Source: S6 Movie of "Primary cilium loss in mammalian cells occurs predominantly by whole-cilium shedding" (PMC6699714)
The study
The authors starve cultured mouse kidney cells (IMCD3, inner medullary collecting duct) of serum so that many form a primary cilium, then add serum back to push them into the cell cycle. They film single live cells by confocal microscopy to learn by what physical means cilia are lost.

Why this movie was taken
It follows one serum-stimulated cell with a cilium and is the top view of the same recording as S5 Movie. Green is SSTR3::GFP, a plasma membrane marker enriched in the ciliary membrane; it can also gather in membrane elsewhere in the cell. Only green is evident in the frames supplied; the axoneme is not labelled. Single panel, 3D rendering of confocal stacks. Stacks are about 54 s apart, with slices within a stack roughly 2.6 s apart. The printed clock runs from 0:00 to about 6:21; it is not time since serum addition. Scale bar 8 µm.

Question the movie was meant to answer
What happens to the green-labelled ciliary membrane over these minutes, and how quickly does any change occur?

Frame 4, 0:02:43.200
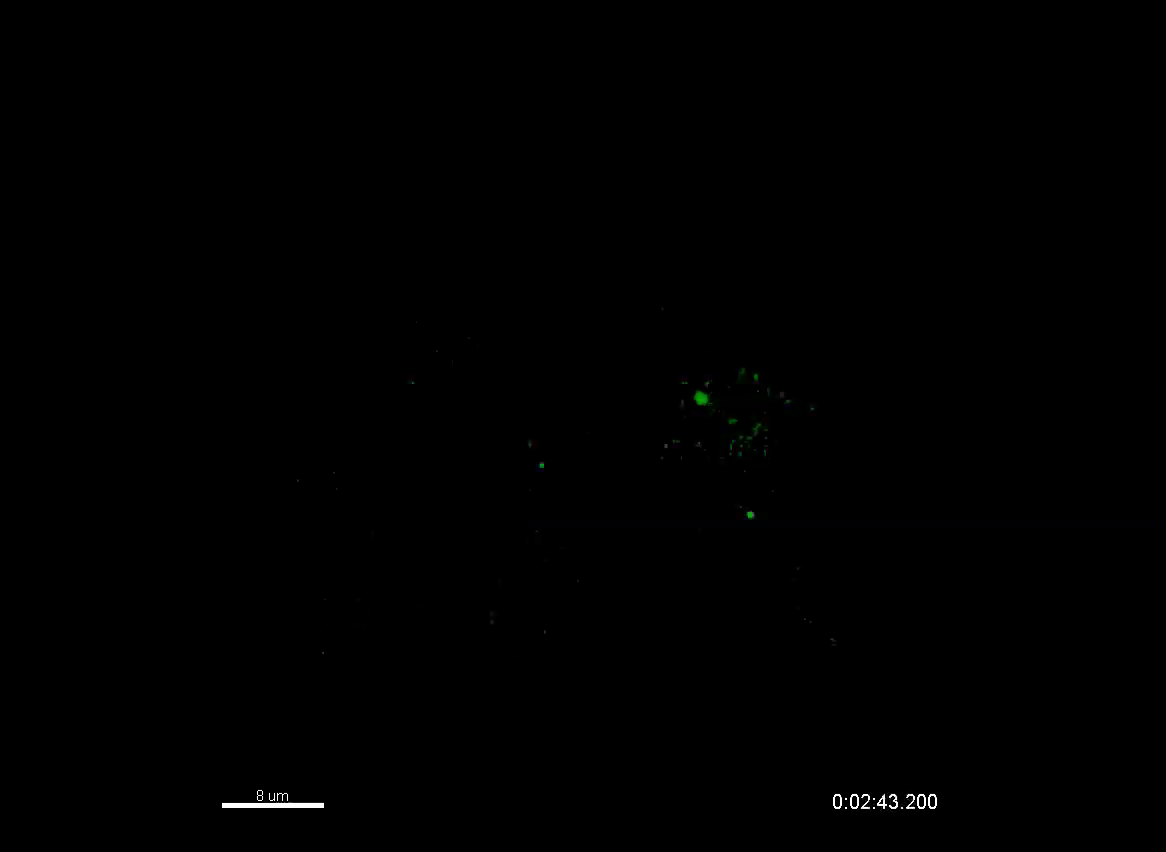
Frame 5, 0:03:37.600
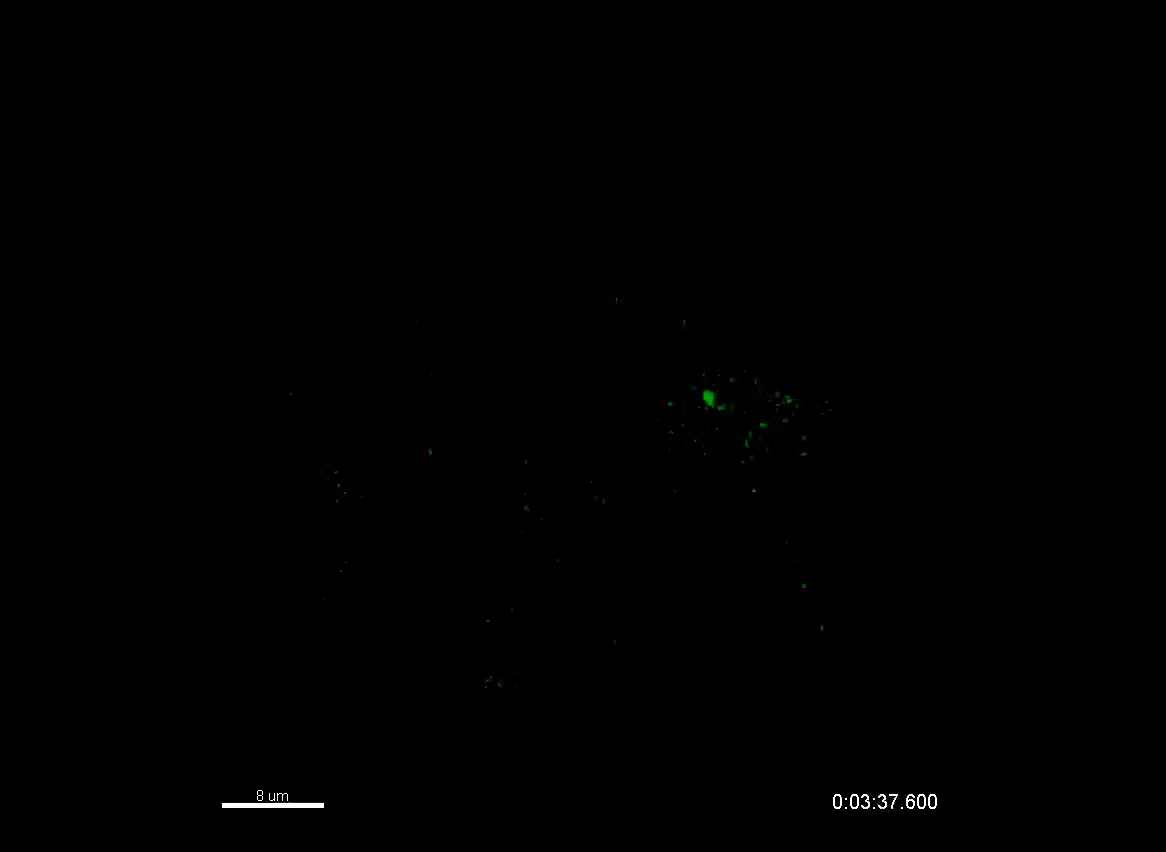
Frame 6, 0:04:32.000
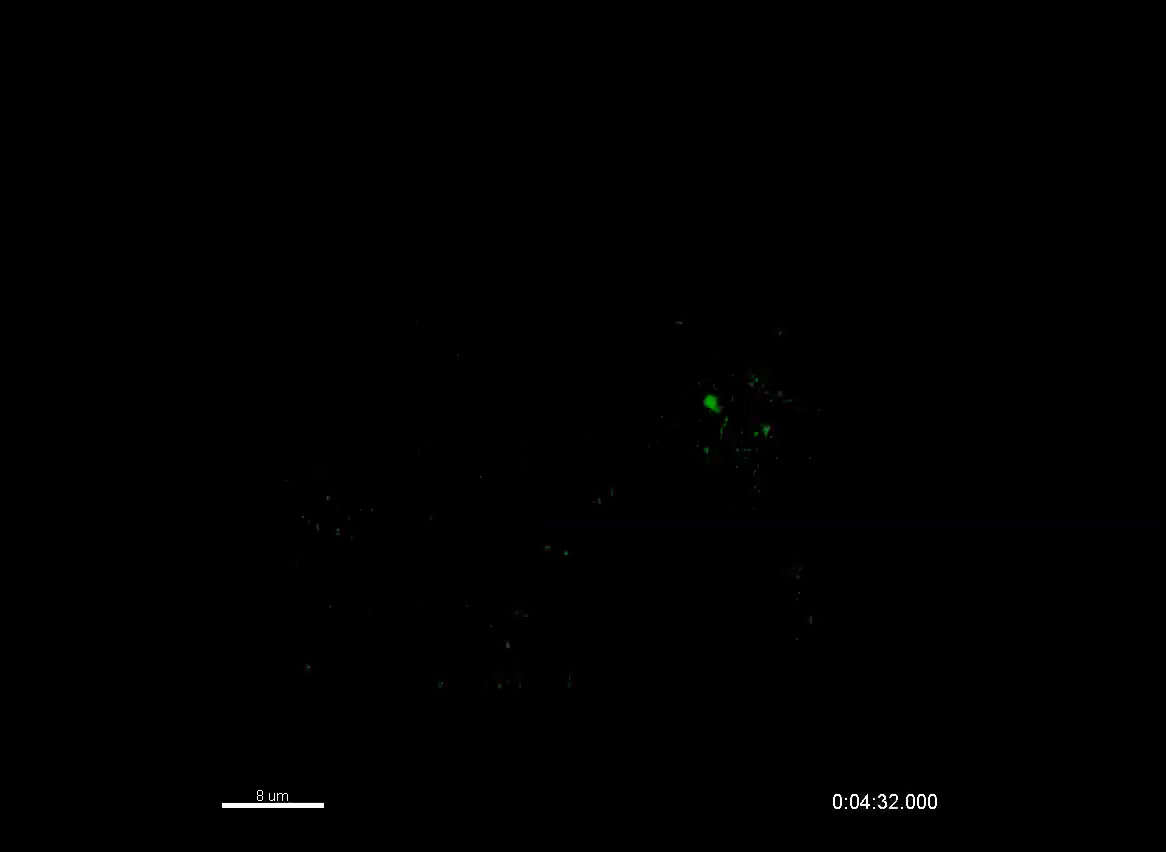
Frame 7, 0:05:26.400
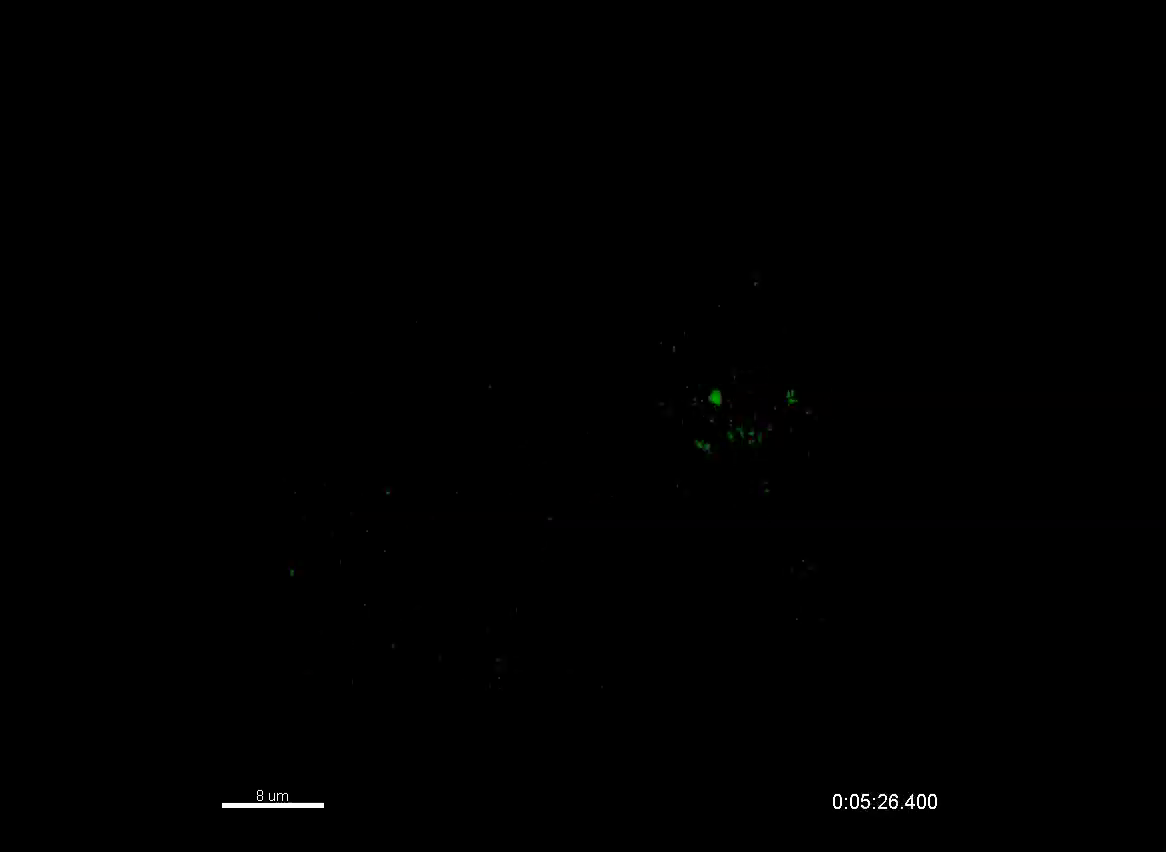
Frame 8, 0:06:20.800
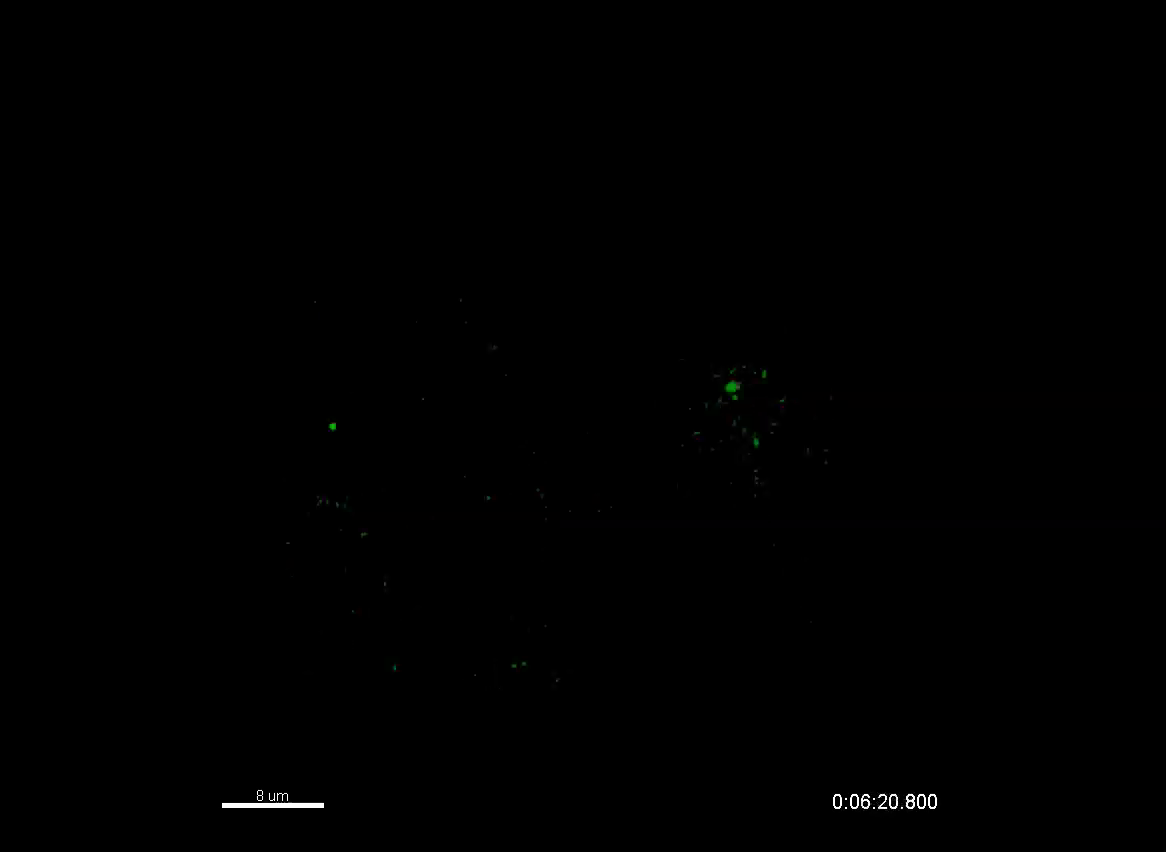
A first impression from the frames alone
The ciliary membrane leaves the cell abruptly and largely in one piece. Frames 1-8 show the bright ciliary membrane persisting as one patch about 1 µm across, with no sustained shrinkage. My notes on later stacks, which are not on these contact sheets, record it missing from its site at 7:15. Bright images of similar width then lie about 8-17 µm away, and about 34-40 µm away at 8:09. Stepwise resorption should leave progressively smaller stages, and none were seen. Release of most of the membrane as one piece is therefore the best inference. The cut itself was not caught, and the axoneme is unlabelled.

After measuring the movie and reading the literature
Short cilium's membrane abruptly leaves the cell
In the one cell filmed, the green-labelled membrane of a short cilium disappears between two image stacks 54 seconds apart and a row of bright green images drifts away above the cell; the paper already reports this as shedding, and the film cannot say whether the row is one moving piece or several.

In the one cell filmed, the bright ciliary membrane persists for eight of eight stacks, then vanishes, with bright bodies appearing nearby. The pixels confirm the first reader's observation. The patch, about 2.5-3 µm tall in the companion side view, keeps its signal to 6:20 (side 38.8-49.5k) and is gone at 7:15 (1.1k) and in all later stacks. At 7:15 a string of images lies 8-17 µm to the side and above; at 8:09 another lies 34-40 µm away; by 9:04 it has left the field.

Release fits better than resorption. Signal above the cell layer is about the same before loss and at 8:09 (40.6k and 39.9k), then 0.6k. The cell layer does rise by 14-16k after frame 8, but frame 8 was unusually low and the rise fades. A bent cilium would not send bright bodies away. One compact image at 7:15 is probably a stray particle, like single drifters in four other stacks. The cut itself falls between images.

There is no independent repeat of a departing body: S5 is the same event. Two of two Instant/Combined movies (S3, S4) lose the cilium within one interval, with no departing body in frames viewed; starved S1 keeps it and S2 shortens slowly.

'Largely in one piece' is untested in the strict sense. The paper explains the string as one moving object caught in successive slices. Sideways that works: most neighbours are 1-4 µm apart. Vertically it is strained: the string spans about 10.8 and then 6.4 µm, with gaps, and its mean height changes little. A compact Brownian body reproduces both stacks in at most about 1.2% of simulated runs. Loose pieces fare no better: diffusing independently, they would stay as compact as seen in at most 0.2%. So something connected but moved by flow, or an extended beaded strand, is left. These criteria were set after seeing the data, and stated slice step and timing do not match the rendered depth.

The source reports the finding outright in its title, text, Fig 3A and S5 caption, and raises and dismisses fragmentation. It is the nearest paper, and only the caveat about vertical spread is added. Tip excision and other shedding are known. The event is real and release is well supported for this cell; cause and cut site are not tested here, and the axoneme is unlabelled in this movie.

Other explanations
1. Fast resorption into the cell: about 1%. It predicts no drifting bright images. The cell layer rises 14-16k after frame 8 but stays below frames 1-7 and falls back.
2. Cilium bent flat or out of the focal range: about 2%. The side-view box above the cell is empty and bright bodies appear at the same step.
3. Unrelated bright debris passing while the cilium is lost some other way: about 4%. Single drifters exist in frames 1, 4, 8 and 11, but each is a small compact image, not a string with summed signal close to that of the patch. It probably does explain the seventh image in frame 9.
4. Within release: a connected beaded strand, about 30%, favoured by z spread two to four times the patch height and by two nearly coplanar images in frame 10 (rows 542 and 545, 13 px apart sideways); a moving body scanned slowly or a small view tilt can imitate both.
5. Within release: loose pieces, about 10%; diffusion should have spread them, unless flow held them together.
6. Photobleaching: excluded as cause; the patch falls in one step and bodies of similar peak brightness (156-167 against 141-171) follow.

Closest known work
Nearest, opened: PMC6699714 (source): same event and conclusion, including the argument that the spots are one structure. Left as new: only the check that the vertical spread is hard to get from one compact body, which does not overturn it.
PMC7368097 (opened in part): serum-induced deciliation in polycystin-deficient cells; cites the source for instant severing and shedding and scores presence or absence of cilia in that assay; no departing body in the passages read.
PMC9438925 (opened in part, review): ciliary vesicles and 'decapitation' of the tip (Phua 2017); tip only, not the whole visible membrane.
PMC6219037 (abstract opening only): distal tip excision in live glioma cells; partial release.
PMC7093003 (abstract opening only): shedding and the transition zone module.

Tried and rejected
Cell-layer brightening as a sign of resorption: a 14-16k rise after frame 8, gone by frame 12 and below frames 1-7; not taken as resorption. Summing top-view images to test one piece against many: uninformative, a moving body is counted repeatedly. Slice step from side-view periodicity: no clean peak. A cilium-only fit of side to top view left a consistent offset in frame 9; fitting with the frame 9 images gave the ordered pairing (rms 2.85 px), but runners-up at 2.9-3.1 px swap pairs. Frame 10 pairing was poor and not used. First simulation, one stack at a time, looked more favourable to one body (0.4-42% for a span of 6 µm or more with three or more runs) than the two-stack test; the latter is the relevant one. Loose-pieces model tested and disfavoured. The cell layer drop from 100k to 62k at frame 8 was not explained. Frame duplication: none.

